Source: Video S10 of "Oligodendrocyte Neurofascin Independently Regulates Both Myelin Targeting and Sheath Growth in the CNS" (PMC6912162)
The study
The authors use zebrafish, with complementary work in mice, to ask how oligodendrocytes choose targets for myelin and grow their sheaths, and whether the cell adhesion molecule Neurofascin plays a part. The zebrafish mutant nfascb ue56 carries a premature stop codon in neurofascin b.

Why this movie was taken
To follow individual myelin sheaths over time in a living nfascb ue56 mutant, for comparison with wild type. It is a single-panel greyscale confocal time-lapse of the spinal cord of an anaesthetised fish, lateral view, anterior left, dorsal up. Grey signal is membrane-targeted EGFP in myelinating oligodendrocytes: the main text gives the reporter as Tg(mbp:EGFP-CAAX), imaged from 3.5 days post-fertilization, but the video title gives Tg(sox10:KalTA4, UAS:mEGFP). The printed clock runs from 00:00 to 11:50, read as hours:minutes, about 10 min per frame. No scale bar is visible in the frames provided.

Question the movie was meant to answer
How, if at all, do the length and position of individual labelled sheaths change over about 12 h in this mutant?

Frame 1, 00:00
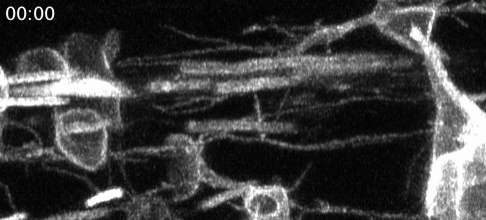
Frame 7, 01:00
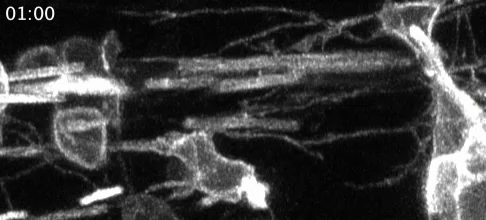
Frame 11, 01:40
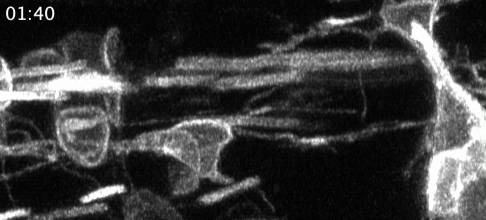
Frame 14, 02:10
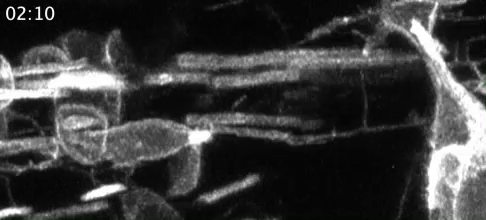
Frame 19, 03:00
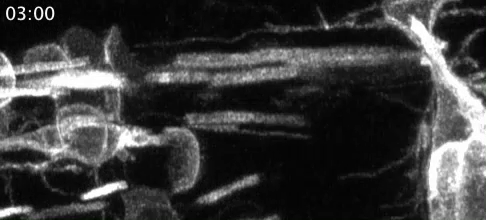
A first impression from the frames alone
A dimmer membrane compartment appears to slide from dorsal to ventral along the bright posterior process, and the exploratory arbor shifts with it. The notes treat the posterior structure as one cell. At 00:00 a dim triangular body at its dorsal end bears the anterior-reaching dorsal branches. It narrows from about 05:00, lies as a bulge lower on the bright process by about 05:20-06:00, and forms a long dim strap further ventrally by 08:00-11:50. The bright process is left with a blunt dorsal tip. The search shifts from dorsal to ventral from about 06:20. The inference is that a second, dimmer cell body, or a large block of cytoplasm in one cell, relocates ventrally and takes the arbor with it. If so, the change in target zone is a move of the cell and not a change in targeting. A change of overlap in depth would look similar.

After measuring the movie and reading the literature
A dim glial cell slides past bright myelin
In one 12-hour movie, the faint body of one branching glial cell appears to move a few micrometres down beside a nearly fixed bright structure; its searching branches thin out above before the move and increase below afterwards, as is known for young cells of the myelin-forming lineage.

No nucleus marker or z-stack is available, so that a soma moves is inferred from shape. The case is one cell in one movie.

The posterior structure is best read as two objects. One is very bright and nearly fixed: an oblique shaft joined to cap-like rims, the look of mistargeted myelin on a neuron in this mutant (inference). The other is dimmer, has its own outline and bears fine searching branches. A dark gap separates their membranes in four of six line profiles; in the other two the membranes adjoin. Around 08:00 the dim body is rounded and clear of the bright tip.

The dim body shifts ventrally. Until about 04:50 it caps the dorsal tip of the bright shaft. Within about 30 minutes the cap is gone and a bulge lies lower; at 07:10-08:10 a wide body lies lower still, then lengthens into a strap. After drift correction, dorsal dim area falls from 678 to 233 pixels while lower zones more than double. A stricter measure gives dorsal 540 to 90 (change near 05:50) and mid-level 709 to 1209 (near 07:10). Several results weaken this: the far-ventral gain nearly vanishes in the strict measure, the bright tip creeps about 10 pixels dorsally, bright pixels lose saturation, and two shape jumps are abrupt.

The claim that the arbor travels with the body is not supported. Dorsal branches thin by about 01:50, three to four hours before the body leaves. A ventral process is plain by 02:20-03:10, before the move. Ventral branching rises near 06:40. Detrended coupling of dorsal body and dorsal arbor is -0.12. A moving cell may contribute to the changed search zone, but cause is untested.

A second dim cell in this movie moves anteriorly and shows a bright rear cap. No ventral slide was followed in five other movies; one control movie is suggestive, from stills only. Nothing here bears on the mutation.

Movement of this lineage is known: precursors migrate dorsally and ventrally in zebrafish cord and, in culture, jump after swelling. The paper uses this movie for sheath growth, and its still crops out most of this structure. The supplement gives the reporter as mbp:EGFP-CAAX, so a moving cell may be rather late in the lineage. That is the only modest novelty, and its stage is untested.

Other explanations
1. Block of cytoplasm moving inside one bright cell: about 8%. For: they touch throughout; no gap in 2 of 6 profiles. Against: gap in the other 4, free rounded dorsal end.
2. Depth overlap, focus or brightness change revealing a strap that was always there: about 10%. For: projection; process faint at frame 1; bright structure loses saturation; abrupt shape jumps. Against: stacks span the cord in z, though authors may crop z; dorsal loss survives a fixed mask.
3. Dorsal process withdrawal and ventral growth with a nucleus that stays ventral: about 6%. For: dorsal arbor goes first. Against: soma-sized body at y 40-75, then 45-120.
4. Drift or registration error: about 1%. Residual is about 10 px at the tip, against a 26 px centroid shift in the other direction.
5. Effect of nfascb loss: a separate question, not testable here; no wild-type cell was followed frame to frame.

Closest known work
Nearest: PMC8473979 (opened): tracks dorsally and VENTRALLY migrating OPCs in zebrafish cord, 55-74 hpf. Same: ventral movement of lineage cells. Differs: younger, olig2 reporter, no arbor described in the passages read.
PMC3648797 (opened): cultured OPCs move in jumps, mean 10 um/h, with soma-front swelling before dislocation; mature cells stationary. Same: stop-go movement, swelling. Differs: in vitro.
PMC5055324 (opened): time-lapse of OPCs migrating dorsally from 60 hpf. Differs: direction, age, reporters.
PMC4181976 (opened): OPC processes sample and retract at the motor exit point. Differs: site.
PMC7523326 (not opened, abstract only): pre-myelinating cells sample axons by extending and retracting.
Left as new: only that one cell visible with an mbp reporter at 3.5-4 dpf appears to move its soma, with dorsal branch loss first. Its stage is untested.

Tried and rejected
Phase correlation gave one late x value of 5.6 px, so brute-force correlation on two landmark sets was used. Two scripts failed. The width kymograph was confounded by the dorsal sheath and the dim triangle behind the shaft, so masked zone areas were used. Raw rank correlations of dim area with arbor (0.63 dorsal, 0.56 ventral) were rejected because both are trends; the detrended dorsal value is -0.12 and no detrended ventral value was computed. Early ventral arbor partly belongs to the departing mid-field cell, so frames 1-16 were left out of its change point. The earlier wording that a control cell 'clearly' translocates was withdrawn: stills 2.5 h apart do not establish identity.

